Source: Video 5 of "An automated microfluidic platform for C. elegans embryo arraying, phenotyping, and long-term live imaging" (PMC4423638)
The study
The authors build a transparent PDMS chip, sealed to a glass coverslip, in which C. elegans adults are cultured. Their naturally laid eggs are carried by flow into an array of 20 small incubators, one embryo in each, for long-term imaging of development and, in other movies, of fluorescent mitochondrial reporters.

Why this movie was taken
It is part of the basic demonstration of the platform, following one untreated wild-type (N2) embryo in one incubator at 25 °C. Brightfield only, 63x oil objective, NA 1.4; there is no fluorescent marker. Single panel. The incubator is about 35 µm wide and 38 µm long. A slow flow holds embryos in place during imaging; the paper describes using either M9 buffer or an E. coli suspension, and does not say which was used here. The paper gives 1 frame per minute, but about half of the file's frames are repeats. The printed clock (hours:minutes) runs from 00:00 to 10:20. Scale bar 10 µm.

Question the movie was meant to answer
Can a single embryo be followed at cellular resolution over many hours in the incubator, and how do its shape and movement change over time?

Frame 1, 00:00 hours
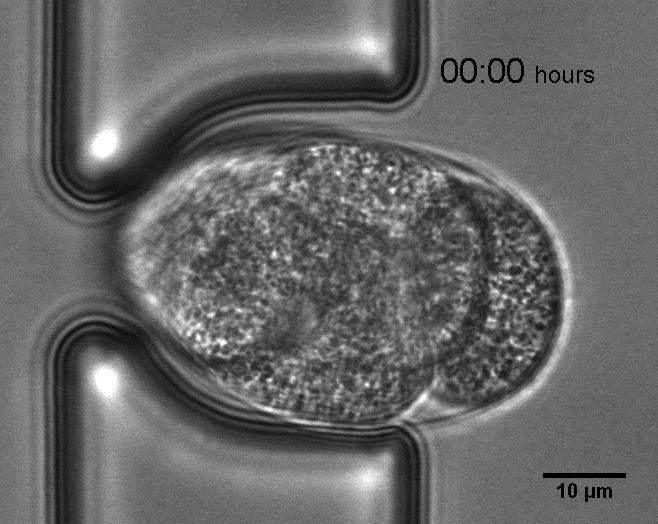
The embryo is in early cleavage, with a few large blastomeres filling a rigid eggshell of chitin and other layers. No marker is present, so contrast comes from yolk and lipid granules packed in the cytoplasm and from the clearer zones that exclude them. One cell caps the open end of the incubator, set off from its neighbour by a curved boundary, with a small fluid-filled notch where the cells round away from the shell. A granule-free patch in the larger mass is probably a nucleus or spindle region. Other boundaries are too faint to count cells securely; roughly four cells is my best guess, and the cap cell may be P2, which would make that end posterior.

In C. elegans, maternally supplied proteins and mRNAs drive these first divisions, and PAR polarity makes key divisions unequal, separating founder lineages. The shell admits little beyond gases and water, so yolk fuels development. In other studies, an invariant lineage then yields gastrulation, ventral enclosure, elongation by epidermal actomyosin contraction, and muscle twitching that turns into rolling.

The movie asks whether one wild-type embryo, held by gentle flow at 25 °C, can be followed through such changes for over ten hours. The intact shell and smooth, granular cytoplasm show no obvious damage at the start.

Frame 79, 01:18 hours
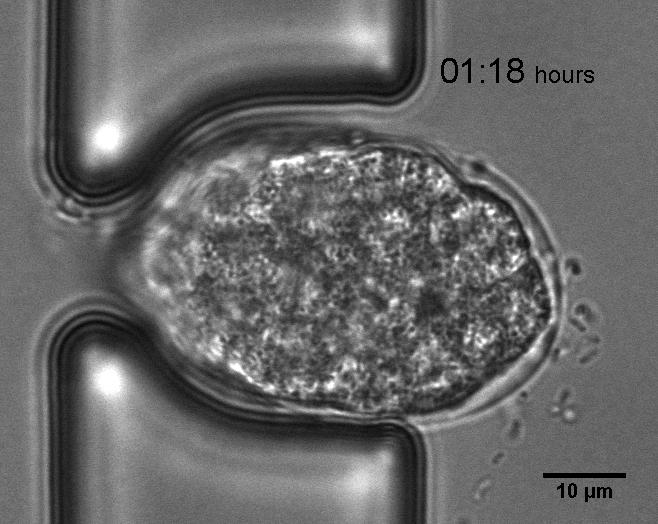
The embryo is dividing rapidly without growing, so the same yolk-filled volume is being split into ever smaller blastomeres inside an unchanged shell. Early on, a round, clear nucleus appears near the open end and clefts cut between cells at the other end. By 00:26–00:40 several wedge-shaped cells meet along sharp borders, and by 01:18 the interior is a mosaic of small, overlapping granular patches and clearer, probably nuclear, areas. In other studies these fast cycles lack gap phases and run mainly on maternal supplies.

The cells also change shape: a cap at the open end bulges at 00:52 between two fluid-filled clefts, flattens by 01:04, and at 01:18 a narrow groove marks that end. Rounding for mitosis followed by division is likely, but a shifted embryo or focal plane could look similar. Gastrulation would be expected about now, yet no inward cell movement is visible.

Rod-shaped particles outside the shell, probably E. coli, suggest a bacterial suspension; none are evident inside.

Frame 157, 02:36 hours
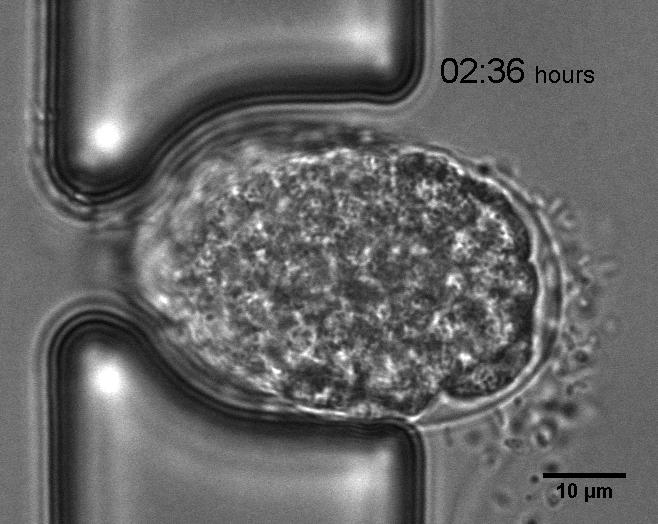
The embryo keeps subdividing its fixed volume, and its outer cells are now shifting against the shell. Granule-rich and clearer patches become finer and more evenly mixed, consistent with many more, smaller cells, though their borders are too faint to count. No axis lengthening or twitching is evident.

The open end changes most. Its groove and fluid gap close by 01:44, when the cells fill the shell almost smoothly. By 02:24 the cells have drawn back, leaving a fluid pocket on one side; by 02:36 a small lobe occupies part of it, behind a notch, while the margin across that end stays scalloped and set off from the shell. Mitotic rounding, cell rearrangement or rotation of the embryo could each do this. In other studies, gastrulation is under way at about this age, with actomyosin constricting the apical surfaces of ingressing cells, but no ingressing cell can be followed here.

Probable bacteria gather outside the shell, yet none appear inside, so the barrier still seems intact.

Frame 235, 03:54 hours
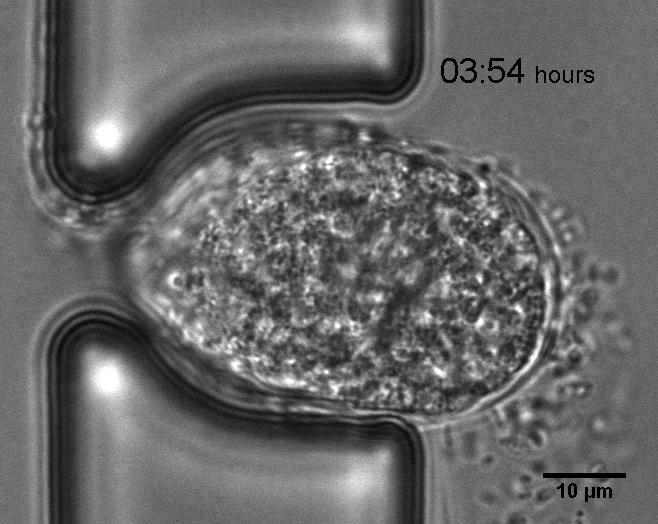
The embryo is probably passing from cell multiplication to building tissues, still without lengthening or visibly coiling. The interior churns less: its granular pattern is preserved better from one sample to the next after 03:00 than in the hour before, as expected if divisions and cell movements are slowing, although a steadier focus would help too. The lobe and notch at the open end are gone by 02:48, and by 03:54 the outer cells form a smoother contour close to the shell, edged by a row of fine granules. In other studies, epidermal cells become joined by adherens junctions and spread over the ventral side at about this age; this margin fits a forming epithelium, but no migrating sheet can be followed.

Inside, a granule-poor band appears by about 03:38 and stays at the same level of the body through 03:54, running obliquely. It is probably a boundary between tissues sorting apart, perhaps the edge of the gut or pharyngeal primordium, or a crease preceding body folding. A change of focal plane or embryo rotation could also reveal it.

The shell keeps its shape, with probable bacteria still outside.

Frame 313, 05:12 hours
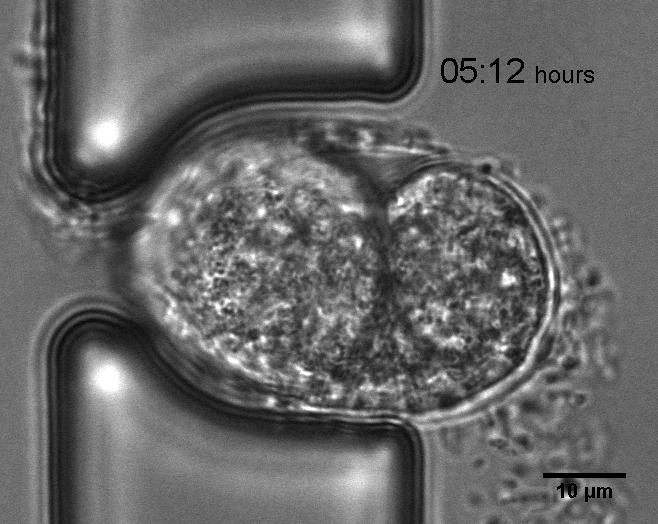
The embryo has begun to fold, passing from a compact ovoid to what looks like the comma stage or just beyond. Shallow notches indent both flanks by about 04:20, by 04:32 a curved boundary sets a larger rounded mass apart from the tissue at the open end, and by 04:46 a granule-poor furrow crosses the body. The furrow opens on one flank by 05:00 and widens into a fluid-filled wedge by 05:12, while the two lobes stay joined along the opposite flank. The open flank is probably ventral, with the larger lobe the head and the smaller the tail, which fits the earlier guess that the open end is posterior.

In other studies, epidermal actomyosin, especially in the lateral seam cells, squeezes the body circumferentially (PMC6027879), so it lengthens and must bend inside its rigid shell. Folding here took under an hour, without obvious swelling of the shell; the slow, steady change from one sample to the next gives no sign of muscle movement yet.

The oblique band of 03:54 faded by 04:08, but the furrow now cuts at nearly the same level, within about 2 µm along the egg. The band may therefore have been an early view of this constriction, although the gap leaves the link unproven.

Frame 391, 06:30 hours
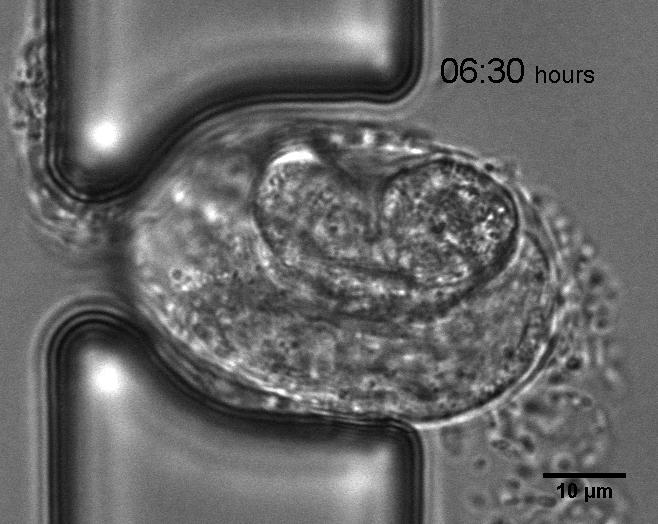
The embryo is elongating into a folded worm, and its body-wall muscle has probably begun to work. Until 05:34 the ventral cleft changes slowly, cutting obliquely and curving beneath the smaller, probable tail lobe, consistent with continued epidermal squeezing. Between 05:34 and 05:36 the cleft swings abruptly to a new course, and the pose keeps changing from then on. The cleft opens on the opposite flank at 05:54, is back on the original one at 05:56 and has switched again by 05:58. Elongation alone would not move it back and forth, so muscle is probably bending and rolling the embryo, though single twitches are not resolved. In other studies, muscle activity begins at about 1.7- to 1.8-fold length (PMC11189629), and the first movements flip the body between dorsal and ventral coils without needing synaptic transmission (PMC9448323).

At 06:30 narrower, overlapping body segments nest within a longer curve, suggesting roughly two-fold length or more. In other studies, muscle tension passed to the epidermis through hemidesmosomes helps drive elongation (PMC6514414). The densely granular segment is probably gut, rich in yolk and granules. Rolling means the open end no longer reliably marks posterior.

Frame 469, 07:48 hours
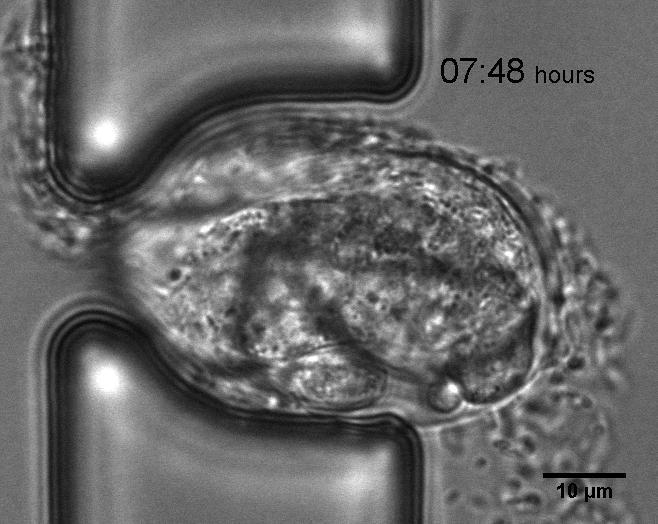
The embryo is now a muscular, folded worm that keeps turning inside its shell while it probably elongates toward threefold. No pose lasts from one sampled moment to the next: blunt, obliquely cut body profiles at 06:44–07:08 give way to long segments lying side by side along the shell at 07:22–07:36, then to a tighter overlap at 07:48. This strengthens the case for body-wall muscle, since steady epidermal squeezing would not reshuffle the folds so often. In other studies, muscle contraction also drives late elongation, with epidermal actin and spectrin remodelling to lock in each small gain in length. Length cannot be measured here because the folds leave the focal plane.

At 07:48 a small oval profile, perhaps the tapering tail, lies near the shell. Beside it, a round body about 4 µm across sits in the fluid; it may be a shed cell or polar body, or a body tip seen end-on. The densely granular segments are probably gut. The shell remains closed.

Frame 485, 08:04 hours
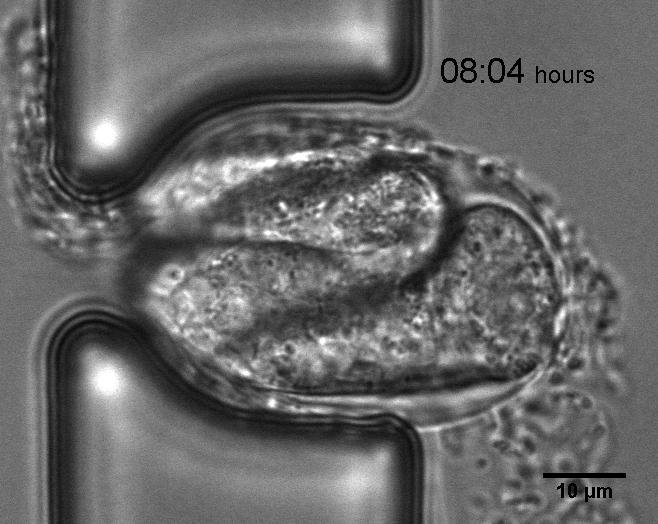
The worm keeps repacking itself inside the shell, taking a new pose in each sample, so body-wall muscle is probably bending and rolling it continually, too fast for this sampling to resolve. At 07:52 one broad segment dominates, its coarse granules, probably gut, ending sharply against smoother tissue. At 07:54 and 07:56 the body has drawn back from the shell at the narrow-channel end, leaving a fluid-filled space that comes and goes until about 08:02 and is largely reoccupied by 08:04. The worm now slides as a compact bundle, and the shell holds its shape.

At 08:04 roughly three segments lie side by side, separated by a sinuous cleft around a blunt, granular end or bend. That fits about threefold length, but segments leave the focal plane, so this is an estimate. Smooth, continuous body outlines suit a sealed epidermis; cuticle secretion, known to begin around this stage, cannot be judged here.

A round profile about 5 µm across at 07:52 lies within the outline of a narrow, blunt-ended segment, so it is probably part of a body tip rather than a loose object. The free-looking body of 07:48 has no counterpart in the neighbouring samples, which makes a body tip seen end-on more likely there too.

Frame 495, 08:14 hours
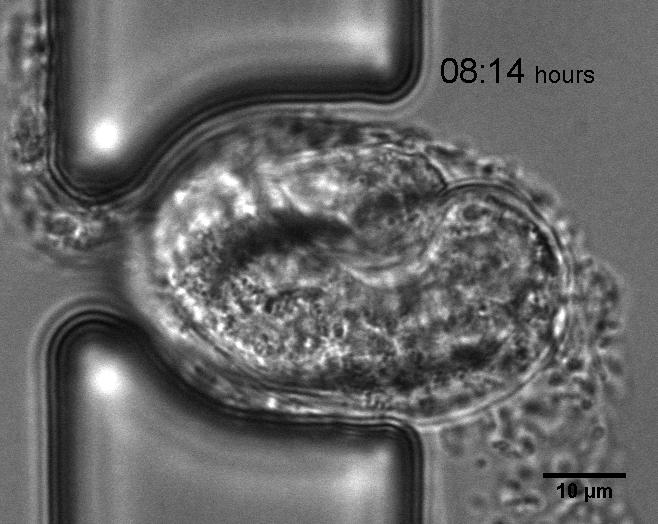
The worm keeps bending and rolling, and some of its moves now visibly reverse, which points to contracting and relaxing body-wall muscle rather than growth. The fluid wedge beside one flank closes between 08:04 and 08:06, reopens by 08:12 and is filled again at 08:14. Over the same minutes a blunt body segment along the opposite flank slides about 6 µm toward the open end by 08:06, stays there through 08:10, and by 08:12 is back near its 08:04 position. By 08:14 the worm has turned again: granular tissue sweeps continuously around a bend at the narrow-channel end, with the cleft enclosed in its curve.

In other studies, dorsal and ventral muscle quadrants shorten opposite sides of the body to bend it. Even two-minute spacing is too coarse to resolve single contractions here. The coarse granules along the bend are probably gut, seen as the body rolled through focus. Outlines remain smooth through these bends, suggesting an intact epidermis, but the overlap prevents any measurement of further elongation.

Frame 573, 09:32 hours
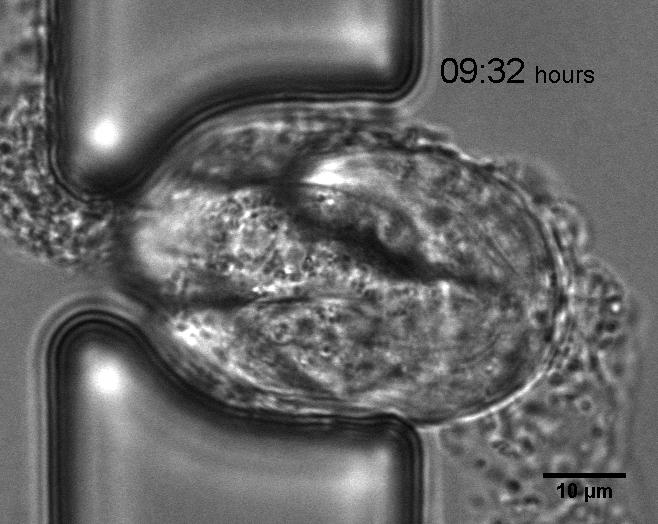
The worm is still a vigorously moving, roughly threefold embryo. A broad granular segment dominates at 08:28, a smoother, granule-poor curve takes over by 08:52, and by 09:06 a blunt granular end or bend lies along one flank. An arrangement with two blunt segments side by side at the open end recurs (08:36, 09:04, 09:20) between quite different packings, so body-wall muscle probably flips the worm among a few folded poses. By 09:32 several segments lie between narrow, oblique clefts.

At 09:26 a rounded, granule-poor segment at the end away from the channel carries a small star of fine lines at its centre. This is probably the pharynx cut across, its lumen drawn out between three sectors of muscle, which would put the head there at that moment. Within the granular segments at 09:32, rounded clear areas among coarse granules are probably gut nuclei. In other studies, embryos at this age secrete the first larval cuticle; the crisp outlines at 09:20 fit that but cannot separate it from epidermis.

A ringed profile about 5 µm across, with a central dot, lies inside a body lobe at 08:28, so it may be a nucleus with its nucleolus or a section through a narrow body part. A small rounded profile beside the cleft at 09:32 may be a body tip. Bacteria thicken in the narrow channel, yet the shell stays closed and the worm has not hatched.

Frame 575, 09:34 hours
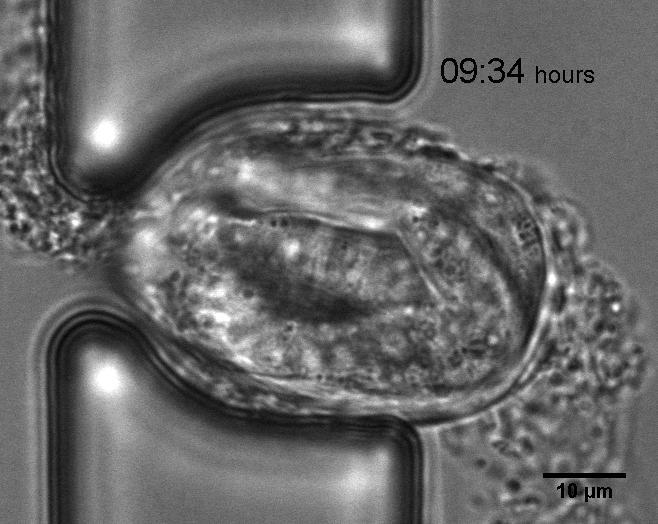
The worm has rolled into another packing within two minutes, far too fast for growth, so body-wall muscle is probably still driving it. The broad oblique cleft of 09:32 is gone. A long, narrow cleft now separates a smoother, granule-poor segment along one flank from a large granular one, and a body bend follows the shell at the end away from the channel. There the body has pulled slightly inward, leaving a thin fluid crescent, so it still slides freely within the shell.

Coarse granules, probably gut, now lie toward the channel end. The sharp, refractile edge along the cleft, and a fine straight line oblique to it, would fit body surfaces stiffened by new cuticle. The line could instead be an internal lumen or an overlapping segment's edge, so neither proves cuticle.

The round body beside the earlier cleft is no longer evident; it may have been carried out of focus, or been a body tip. The worm has not hatched.

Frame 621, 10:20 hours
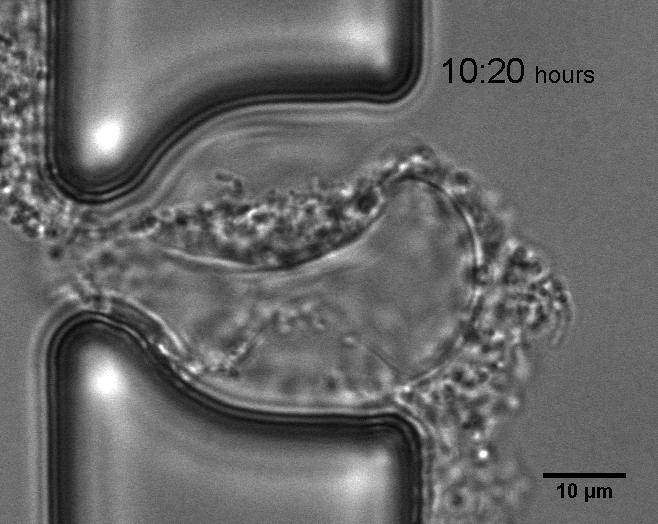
The worm has hatched: at 10:12 it still fills the shell, and by 10:14 only a clear, collapsed shell remains, so it escaped in about two minutes or less. Until then it kept repacking in every sample, so body-wall muscle probably stayed active to the end. At 10:00 a rounded body segment shows a clear three-armed figure at its centre, which is probably the triradiate lumen of the pharynx in cross-section; fine internal lines at 10:04 and 10:12 may be the same organ seen obliquely.

In other studies, hatching combines the protease HCH-1, required to digest the outer eggshell (PMC2824743), with pushing by the larva. The empty shell has already caved in along one flank at 10:14, with bacteria filling the dent, so it is flexible; enzymatic softening, lost internal support and flow could all contribute. The exit falls between samples, and no clear tear is visible.

From the first movement to hatching took about 4.6 hours, against roughly six hours in another study (PMC9448323), a difference in the direction expected if 25 °C speeds development. The incubator therefore probably did not seriously delay this embryo. The small round profiles seen earlier have no evident counterpart in the empty shell.

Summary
A maternally supplied *C. elegans* egg builds a larva inside a closed shell, first by dividing, then by reshaping tissues, then by using muscle. At 00:00 a few yolk-filled blastomeres, probably about four, filled the shell. By 01:18 cleavage had made a mosaic too fine to count, with no overall growth. The outer cells shifted until about 02:36; the interior churned less after 03:00, and by 03:54 a smoother margin fitted, but did not prove, an epidermal sheet. From about 04:20 to 05:12 the embryo folded to about the comma stage as a furrow opened on one flank. In other studies, epidermal actomyosin drives this elongation.

Between 05:34 and 05:36 slow reshaping gave way to abrupt pose changes, so body-wall muscle had probably begun to work. Folded segments at 07:48 and 08:14 suggest about threefold length. A star-shaped figure at 09:26 and a three-armed one at 10:00 are probably the pharyngeal lumen. Turning continued to 10:12; by 10:14 the shell was empty and caved in, so the larva had hatched.

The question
Partly. One embryo was clearly followed for over ten hours, from early cleavage (00:00) to an empty shell (10:14). Shape change is clear: compact ovoid (03:54), comma (05:12), folded worm (07:48). Movement is clear in kind: cell shifts before about 02:36, then frequent repacking from 05:36, with some moves reversing (05:54–05:58, 08:04–08:12).

Cellular resolution holds only early. Cell borders and some nuclei are visible to about 01:00, but from 01:18 unlabelled cells overlap in one focal plane and none can be tracked. Single contractions are too fast for the sampling, and body length is hidden by folds. The exit was not caught, and one embryo cannot establish that the incubator is harmless; in the paper's movie of 20 embryos, two remain unhatched at the end.

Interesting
1. Movement began abruptly at 05:34–05:36, and the change between two-minute samples never fell back to its earlier level before hatching. Another study finds a less active phase and, about an hour before hatching, brief pauses every 25–50 s (PMC9448323). Two-minute sampling cannot see such pauses, and even a slower embryo could look new each time, so this does not show that they were absent. Confident of the onset, low confidence about quiescence. Imaging several frames per second, with a muscle calcium reporter, would test it.

2. A round body about 4 µm across looked free in the fluid at 07:48, but only in that sample. Round profiles at 07:52 and 08:28 lie inside body outlines, so a body tip seen end-on or a nucleus may explain them, and a polar body or shed cell is possible only for the first. Low confidence. A membrane and histone reporter with z-stacks would distinguish these, and *ced-3* mutants, which shed extra cells, offer a comparison.

3. The empty shell had buckled inward within about two minutes of the last sample showing the worm, and fine granular material lies within its outline. Empty shells also look crumpled in several incubators of the 20-embryo movie, so the wall is evidently flexible after hatching, perhaps through HCH-1 action; the granules could be bacteria that entered through the exit, bacteria on its surface, or embryonic residue. Confident of the buckling, unsure of the rest. Fluorescent bacteria and *hch-1* mutants would test this.

